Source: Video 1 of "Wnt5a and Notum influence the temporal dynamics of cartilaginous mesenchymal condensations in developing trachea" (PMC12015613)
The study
The authors use mouse embryos, explants and isolated cells to test how the Wnt ligand Wnt5a and the Wnt de-acylase Notum act in the tracheal mesenchyme that gives rise to the cartilage rings.

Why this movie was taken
It is the vehicle (DMSO) reference for companion movies of explants treated with inhibitors of Notum, CamK or JNK. Larynx-trachea-lung tissue from an E12.5 Sox9KIeGFP embryo is grown at an air-liquid interface. Green is GFP reporting Sox9, expressed by tracheal chondroblasts and distal lung epithelium. Single panel, EVOS M7000 microscope. The methods say the time-lapses were recorded overnight between 24 and 42 h of culture; no clock or scale bar is visible. The asterisk marks the lung; an arrow is added on the tissue.

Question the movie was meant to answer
Does the Sox9-GFP pattern along the airway change during culture, and if so when and where, and does the lung change?

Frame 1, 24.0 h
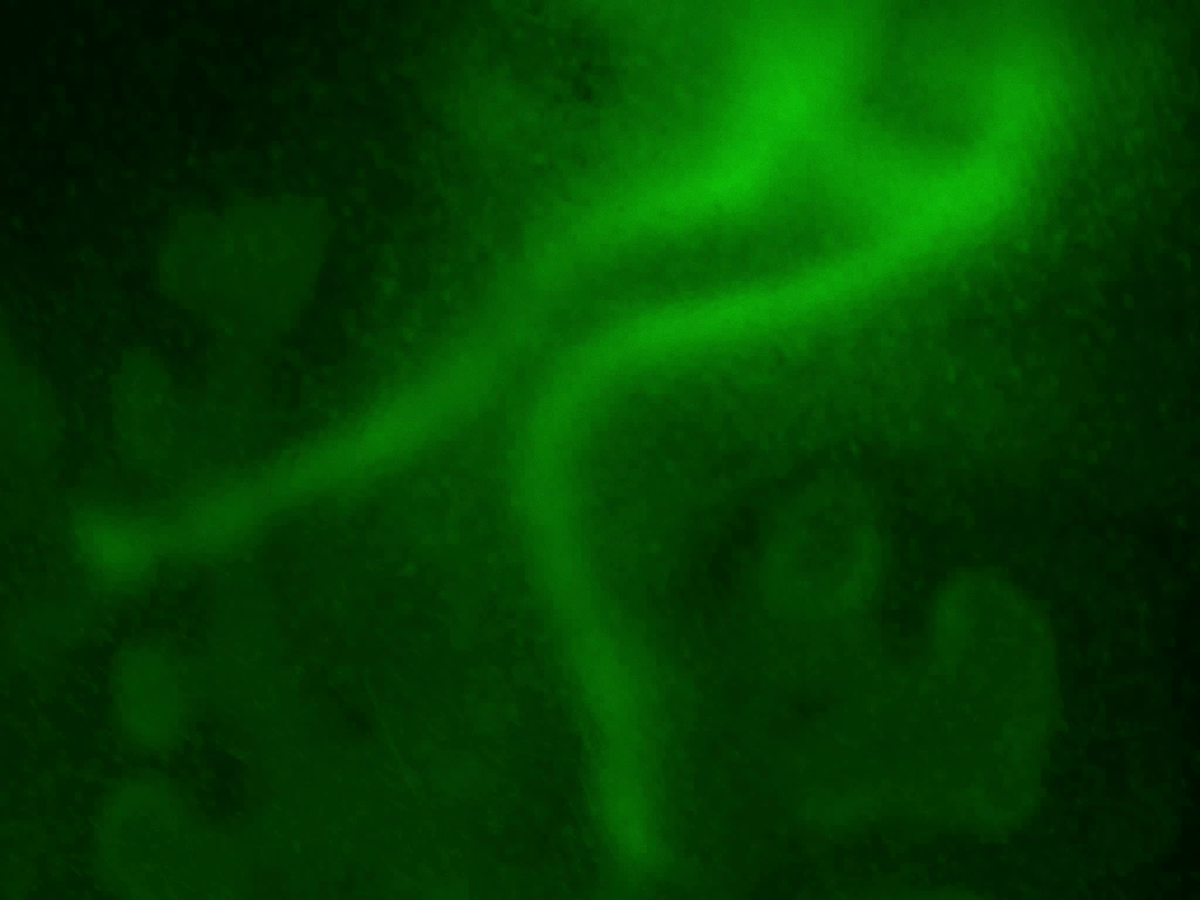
The explant is an embryonic airway whose ventrolateral tracheal mesenchyme is committed to cartilage but has not yet divided into rings. In the mouse, Wnt ligands secreted by the epithelium act with Shh and BMP signalling to establish Sox9-positive chondroblasts in this mesenchyme, first as continuous columns. A Sox9-EGFP knock-in is uniform along the trachea at E12.5 and periodic by E13.5, with stronger contrast at E14.5 (PMC7642454). The clusters become the C-shaped rings that hold the airway open, and low-Sox9 mesenchyme occupies the spaces between them. Wnt5a probably helps the cells move and adhere through non-canonical signalling, and Notum, by removing the lipid Wnts need for activity, restrains that signalling. This recording asks when and where the columns break up without inhibitors; the authors' supplement text describes it as the control.

At 24 h, Sox9-GFP runs as two smooth bands along the trachea, flanking a dimmer core, and the close-up shows no repeated gaps or nodes. The bands separate at the bifurcation and follow the main bronchi. Reporter is strongest toward the presumed larynx, where more cartilage-forming mesenchyme probably lies, although thicker tissue would also look brighter. In the lung, faint rounded and curved profiles fit Sox9-positive distal epithelial buds, the progenitors that drive branching. Individual cells are not resolved, so subtle early clustering could be missed.

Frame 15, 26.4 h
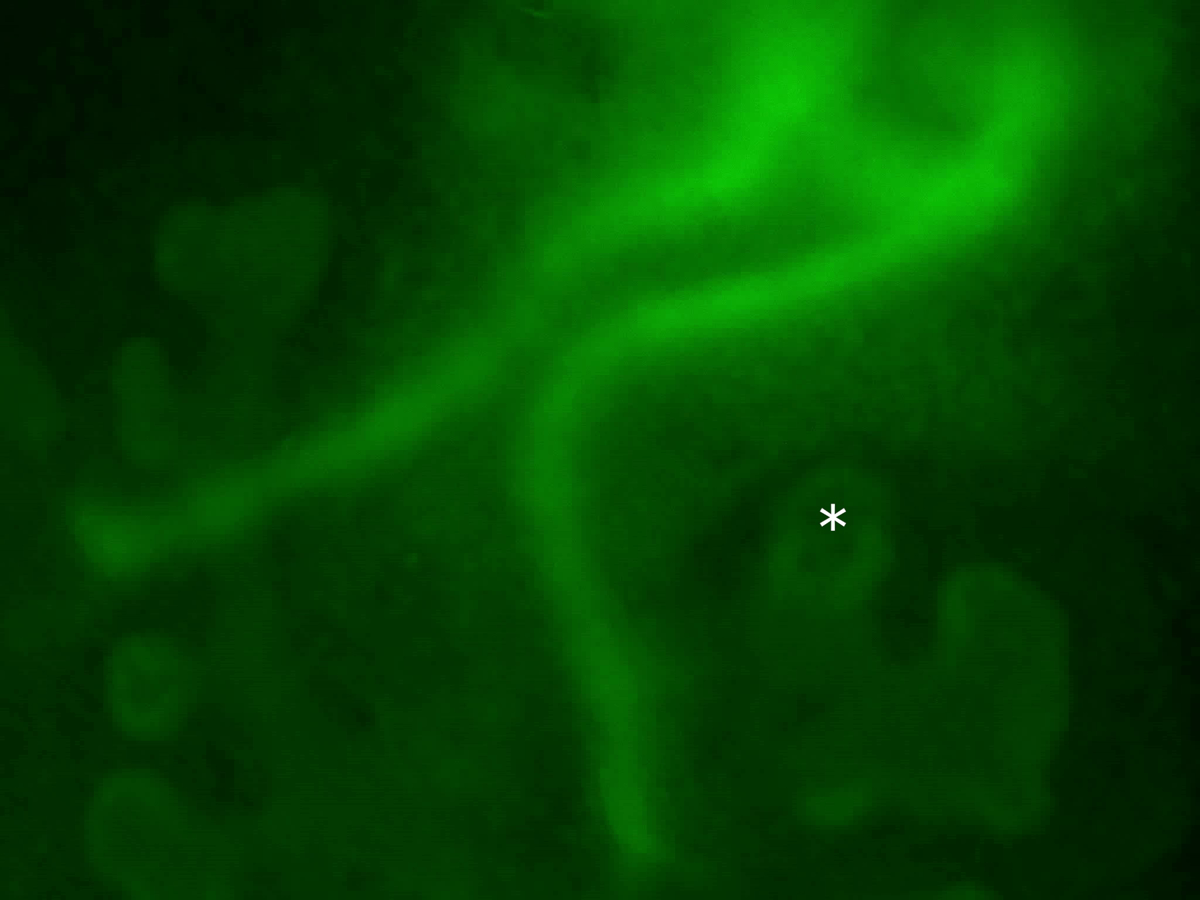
The tracheal cartilage progenitors remain a continuous domain through these 2.4 h: both Sox9-GFP bands are still smooth from the larynx to the main bronchi, with no repeated gaps or clusters. The reporter brightens slightly along the trachea, which could mean Sox9 is still being expressed and stable GFP is accumulating, though focus or exposure could also contribute. Any sorting of cells into future rings is therefore still below what this view resolves.

The lung changes more. Distal buds become better outlined, and a small bud that looked like a filled disc now has a brighter rim around a dimmer centre, as expected of Sox9-positive epithelium around a lumen. The two-lobed bud on the same side shows a clearer cleft, and some bud edges have moved slightly outward. This fits continued growth and early branching, probably driven by mesenchymal FGF10 acting on the tips, but the sharper rims may partly reflect tissue settling into focus.

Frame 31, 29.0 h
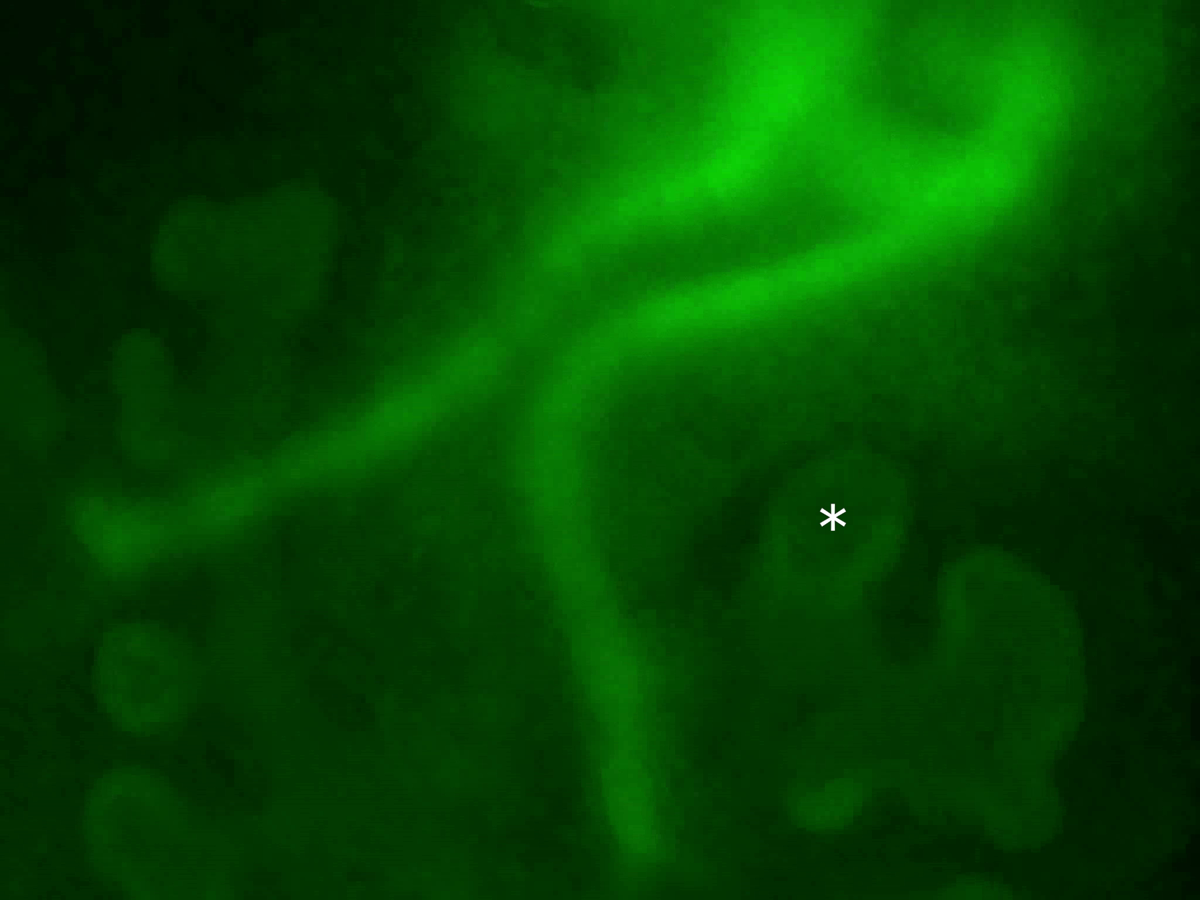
The distal lung epithelium keeps growing and branching while the tracheal cartilage progenitors begin to lose their smoothness. The Sox9-positive bud at the asterisk widens steadily. The large neighbouring bud extends outward, and its lower margin becomes more scalloped, with a small rounded lobe at one end and a second lobe bulging at the other. On the opposite side, the bilobed and ring-shaped buds also enlarge slightly. Because the buds expand away from the airway on both sides while the bronchi barely move, growth explains this better than drift or the focus change I allowed for earlier. Proliferating tip progenitors and luminal fluid pressure probably drive the expansion, and local epithelial bending would form the clefts.

Along the trachea, Sox9-GFP brightens modestly, most toward the larynx, consistent with continued reporter accumulation. From about 27.5 h faint unevenness rises in the distal trachea just above the bifurcation, in the band that continues into one main bronchus; its local variation in brightness grows by roughly a third and stays up. The two bronchi remain almost as smooth as before. This may be the first sorting of chondroblasts into clusters, but the contrast is too low to count nodes by eye, and a band bending in depth could also look uneven.

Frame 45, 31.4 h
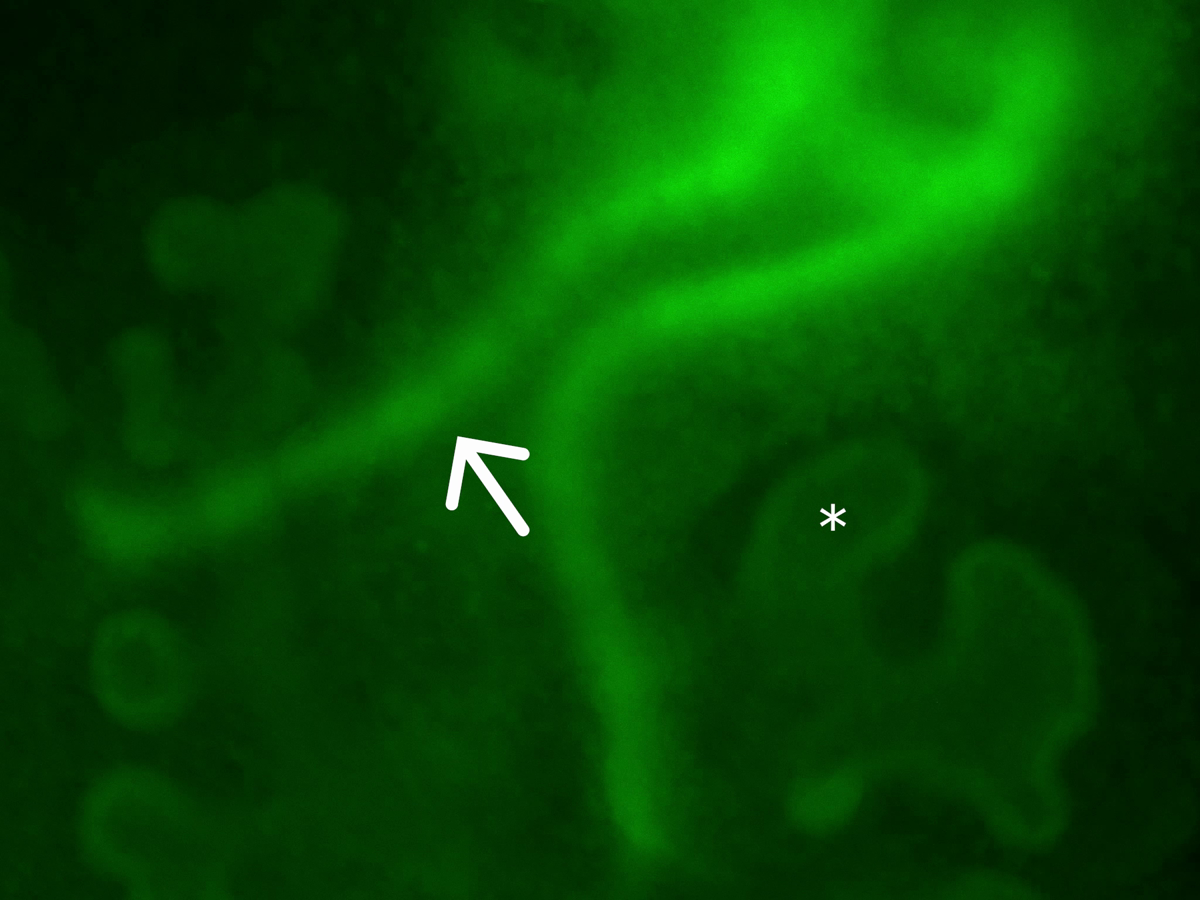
The cartilage progenitors on either side of the bifurcation start to cluster at intervals. In the distal trachea the Sox9-GFP band that leads into the arrowed bronchus now carries faint swellings spaced at about half to two-thirds of the distance between the two tracheal bands, and the bronchus itself shows a fuller stretch, a dimmer one, then a brighter patch farther out. The unevenness has risen steadily since about 27.5 h rather than flickering, and it matches the authors' statement that condensations appear near 30 h. That equals roughly E13.75, close to the in vivo schedule, where periodic Sox9-EGFP is present by E13.5 and tracks Sox9 protein (PMC7642454). Cells gathering, or Sox9 falling between clusters, would both give this picture. Toward the larynx the bands remain smooth.

The distal lung epithelium also branches. The bud at the asterisk lengthens away from its base into an oval, and its large neighbour pushes outward while one lower lobe draws out behind a deeper indentation. On the opposite side an upright bud narrows at its waist, and a faint new bud becomes visible beside the arrowed bronchus, though it could have risen into focus. Thin Sox9-positive rims surround dimmer interiors, consistent with widening lumens.

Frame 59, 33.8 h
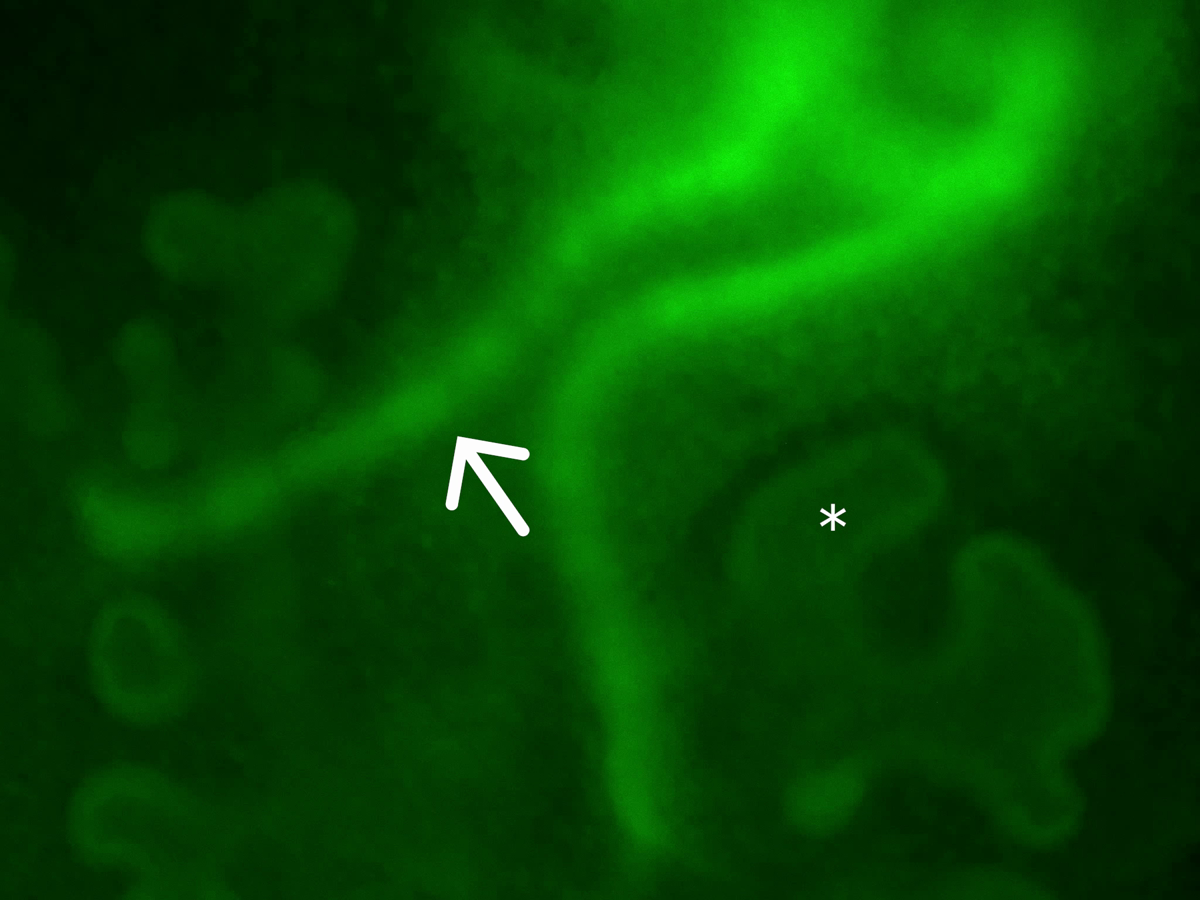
The cartilage progenitors of the distal trachea continue to sort into clusters. On the band leading to the arrowed bronchus, faint Sox9-GFP nodes now repeat at fairly even intervals from just above the bifurcation into the bronchial origin, and their local contrast is about double that at 24 h. The nodes keep their order and spacing from image to image while the contrast rises, which fits slow condensation better than noise or a focus change. The arrowed bronchus shows a shallow dip beside the bifurcation and others farther out. The opposite tracheal band and its bronchus are only slightly uneven, so the two sides are not in step, or they lie at different depths. No gap is complete, and the laryngeal part of the trachea stays continuous.

The distal lung epithelium grows steadily. The bud at the asterisk lengthens and broadens, its large neighbour and lower lobe push outward, and the opposite ring-shaped bud enlarges around its lumen. The upright bud beside the bronchus becomes a dumbbell, with Sox9 strongest in its two ends as expected of two tips joined by a stalk, and the new small bud near the arrow is now distinct. The bilobed bud's cleft has barely deepened yet. Continued growth makes general tissue decline an unlikely explanation for the dips.

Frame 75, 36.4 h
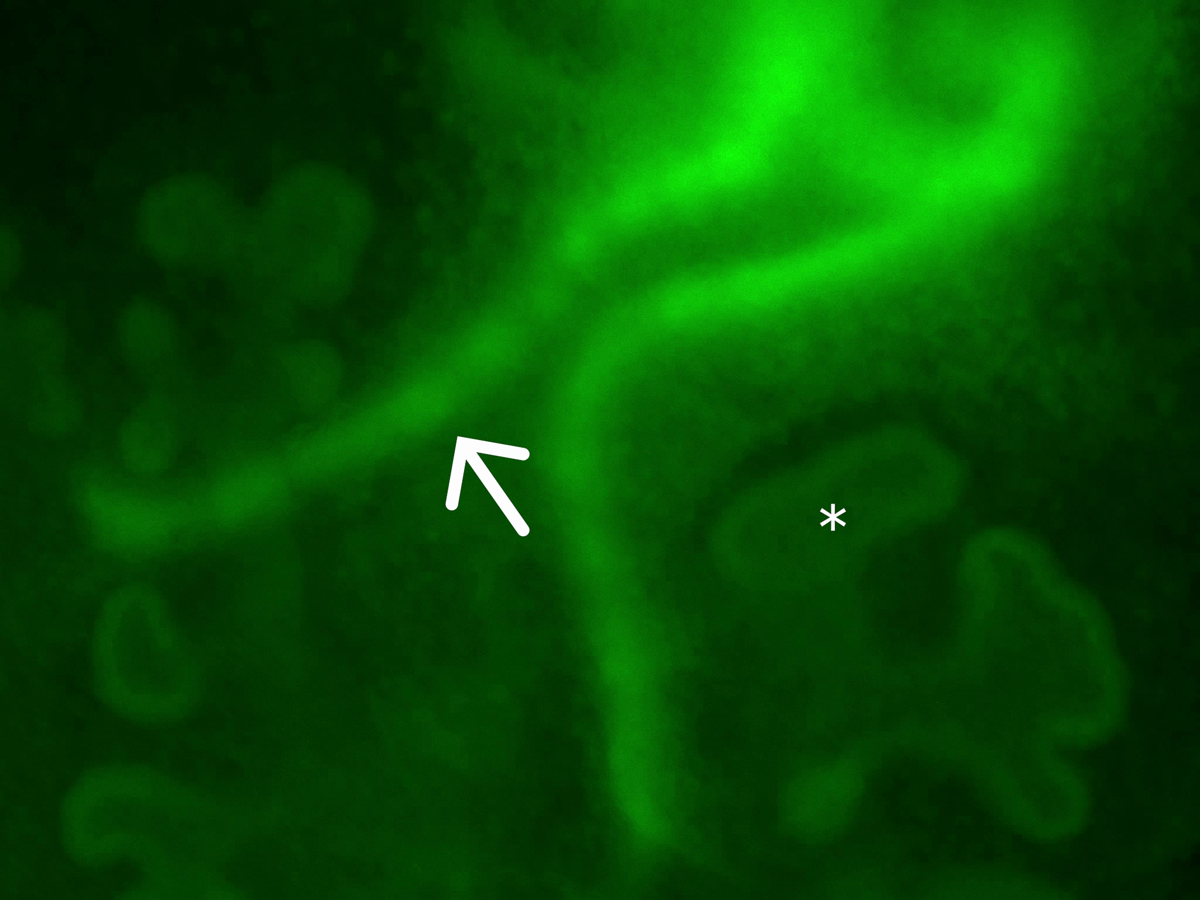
The distal lung epithelium shifts from mostly enlarging to dividing its tips. The bilobed bud's cleft roughly doubles in depth as its two lobes round up and advance, and the dumbbell-shaped bud beside the bronchus thins at its waist until its ends look like separate tips. The bud at the asterisk lengthens at both ends; its leading tip becomes blunter and slightly angular, a shape that often precedes splitting in lung, and its airway-facing end forms a rim of its own. The large neighbour edges outward while its outer flank becomes wavy, with one shallow dent behind the tip. The opposite ring-shaped bud narrows into a teardrop. Proliferating epithelium may be buckling against its mesenchyme, though a fall in luminal pressure or airway smooth muscle contraction could also fold it.

The cartilage progenitors of the distal trachea hold their pattern: Sox9-GFP nodes on the arrowed side stay in register and their contrast levels off. The bronchus on the other side now begins to follow, with low swellings and dips where it was nearly smooth. Clustering therefore seems to reach different parts of the airway at different times, while the band near the larynx still shows no regular nodes.

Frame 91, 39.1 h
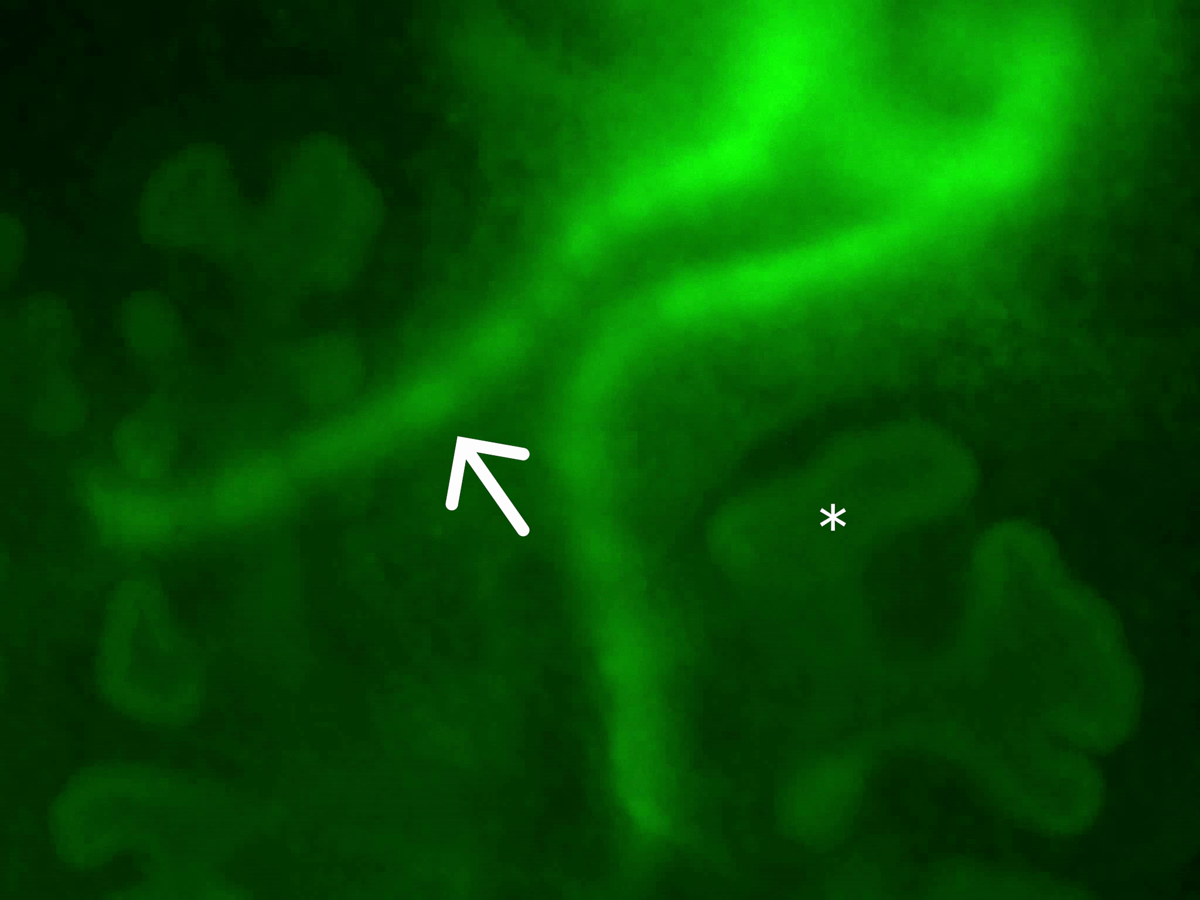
The distal lung epithelium continues branching, with tips advancing faster than the clefts between them. In the bilobed bud, both lobes extend away from the airway while the cleft floor stays nearly fixed, so the cleft grows about half as deep again by outgrowth on either side, probably as FGF10-responsive tips proliferate and the cleft is held back. The large bud beyond the asterisk also expands, and its notch with the lower lobe narrows toward a slit. The dent behind its leading tip deepens while the finer ripples along the flank become less distinct, so that fold behaves like an early cleft. At the asterisk bud, the airway-facing end rounds up and its Sox9-GFP strengthens while the leading tip's hardly changes; this looks like a second tip with high Sox9, although tissue turning toward the objective would also brighten it. The leading tip stays blunt and uncleft. The opposite teardrop bud tapers further while its broad end widens.

The cartilage progenitors of the other main bronchus become clearly nodular: Sox9-GFP swellings stand out at repeated intervals, and their contrast is close to twice that at 24 h. The nodes on the arrowed side sharpen a little and stay in register. Toward the larynx the bands are still continuous, where thick bright tissue could hide early gaps.

